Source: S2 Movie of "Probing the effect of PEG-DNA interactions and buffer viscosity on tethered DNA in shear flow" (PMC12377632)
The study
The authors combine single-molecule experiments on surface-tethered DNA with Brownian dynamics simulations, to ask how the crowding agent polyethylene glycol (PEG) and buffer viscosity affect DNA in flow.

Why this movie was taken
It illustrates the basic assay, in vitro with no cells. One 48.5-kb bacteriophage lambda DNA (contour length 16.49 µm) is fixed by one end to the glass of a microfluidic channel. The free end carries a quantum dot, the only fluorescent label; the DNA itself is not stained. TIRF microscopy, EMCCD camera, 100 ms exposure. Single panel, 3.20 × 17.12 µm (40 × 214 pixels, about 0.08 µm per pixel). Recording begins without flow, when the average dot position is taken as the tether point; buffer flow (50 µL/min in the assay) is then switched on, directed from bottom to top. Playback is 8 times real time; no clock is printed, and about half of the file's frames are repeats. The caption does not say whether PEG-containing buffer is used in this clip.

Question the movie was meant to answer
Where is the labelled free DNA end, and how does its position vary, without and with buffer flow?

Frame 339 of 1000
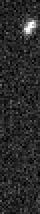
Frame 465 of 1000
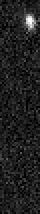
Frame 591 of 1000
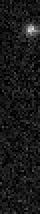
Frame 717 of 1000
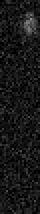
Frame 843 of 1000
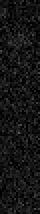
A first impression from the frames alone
Under steady flow the end scatters more along the flow than across it, the reverse of a simple tensed chain. The notes measure about 0.4 µm along the channel and 0.26-0.28 µm across it in every part of the steady record. A worm-like chain pulled by its end to about 69% should give roughly 0.2 µm along and 0.4 µm across. The gap has two parts: excess along-channel scatter and a shortfall across the channel. Shear coupling, where height changes alter drag, can plausibly raise the first but does not obviously lower the second. Exposure averaging should shrink the faster along-channel motion more, which would make the mismatch worse. Partial wall contact, flow ripple or the non-uniform tension of a drag-loaded chain could contribute. Earlier work on tethered DNA in shear describes enhanced streamwise fluctuation, so the persistent sideways shortfall is the less expected part.

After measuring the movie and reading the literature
Flow makes a DNA end jitter mostly lengthwise
The free end of one flow-stretched DNA scatters about 1.5 times more along the flow than across it, as expected for a DNA chain dragged along its whole length, and much of its apparently small sideways scatter (not clearly all) is motion smeared inside each 0.1-second exposure.

Two limits come first. This is one molecule, and no simulation I ran reproduces both of its measured values: the simulated sideways scatter stays about 0.05 µm too high.

Lambda DNA tethered in shear flow feels drag along its whole length, so tension is highest at the tether and almost vanishes at the free end. When the chain drifts away from the glass it meets faster flow and stretches; when it sinks it shortens. The first reader saw the end scatter more along the flow than across it and called the sideways part unexpectedly small.

The scatter is real. In 349 of 369 images the SD is 0.40 µm along and 0.27 across, ratio 1.49 (1.35-1.64). The order holds in 5 of 5 segments and 9 of 9 windows of 35 images, and survives detrending, rotation and removal of saturated images.

The benchmark was unsuitable. A chain pulled by its end gives 0.23 along and 0.36 across, as the reader said. The same chain loaded by shear gives 0.73 and 0.39, with along larger in 8 of 8 runs and tied to height. Adding moderate wall drag brings the along value to the measured one; strong wall drag nearly erases the order. The reversal is thus expected of a plain chain for no or moderate wall drag, not for every drag law. The recirculation behind it is classic.

The sideways value is partly a camera effect. Exposure averaging takes the simulated 0.39-0.40 µm to 0.32-0.34. In the movie, spots are 0.39 by 0.33 µm wide and some are double-lobed. Returning that width gives 0.35-0.43 µm across, depending on an unmeasured point spread; a rendering test shows the correction works across when the point spread is known. Faster relaxation in real DNA could account for the rest, as could surface contact, although successive positions are uncorrelated. I did not separate them.

So shear coupling and non-uniform tension are supported as sufficient in simulation, not shown in this molecule. A large sideways deficit is not supported; a small residual against my simplified model remains.

The source paper reports the along-flow value, 0.397 µm without PEG, and says positions are exposure averages. Figures 1-7 show no across-flow value under flow. S1 Movie lacks the sideways axis, so repetition is untested. Overall: a sound measurement of mostly known behaviour.

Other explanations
(1) Surface contact reducing sideways motion, about 10%. FOR: the residual across gap; 10% PEG made DNA bind the surface in this assay. AGAINST: successive positions uncorrelated (0.03 and 0.02, SE 0.05), and sideways amplitude inside the exposure is at or above simulation (movie 0.23-0.34, simulation 0.20-0.23). Not excluded.
(2) Defocus or a wide point spread making the correction too large, about 10% as the main source of spot width. FOR: spots broaden late (0.44/0.38). AGAINST: 262 of 349 spots are longer along the flow, and several are double-lobed. With sigma 0.25 µm the early segments still give 0.33-0.38 across.
(3) Flow ripple or drift, about 3%. Detrending changes nothing and no peak stands out; ripple faster than imaging is untested.
(4) Localisation, saturation, edge or blinking, about 1%: errors 0.014 µm or less and thresholds do not matter.
(5) PEG in the buffer, about 2%: along SD 0.40 fits the paper's 0% value 0.397, not 0.265 at 5%, though the single-molecule spread (SD 0.11) is wide.
Percentages for (2) overlap with the main explanation: both involve an ordinary chain.

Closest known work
PMC6473708 (review, opened), nearest in mechanism: describes Doyle 2000 and Lueth & Shaqfeh 2009, in which the free end of tethered DNA in shear recirculates because thermal height changes couple to the velocity gradient. The passages read give no along/across ratio for the end. Those two original papers were not opened.
PMC12377632 (source, opened): same molecule type, along-flow scatter and model class; no across value.
PMC5831119 (opened): the free end of flow-stretched DNA fluctuates widely because tip tension is low; corrects camera blur and aliasing; surface friction may damp transverse motion. Uses beads and end pulling.
PMC6403890 (opened): tension maximal at the grafted end; collapsed chains.
Left as new: only the across-flow number and the spot-width estimate of hidden motion for one molecule.

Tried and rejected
A first 40-spring simulation was unstable (extension below 1 µm) and discarded for 20 springs at 1 µs steps. My earlier claim that the corrected across value leaves no shortfall was too strong: it depends on the unmeasured point spread, and the centroid gap persists in all simulations. Exposure averaging does affect along more in simulation, as the first reader expected (correlation at 100 ms lag 0.05 along, 0.36 across), yet in the movie the hidden fraction is as large or larger across; this mismatch is unexplained. Simulated contiguous exposures would give frame-to-frame correlations of 0.25/0.58, the movie 0.03/0.02: either images are spaced wider than 100 ms or relaxation is faster; no clock decides. Height-dependent drag was simple and isotropic; full hydrodynamic interaction was not run. Flow-rate variation and more molecules were not available.

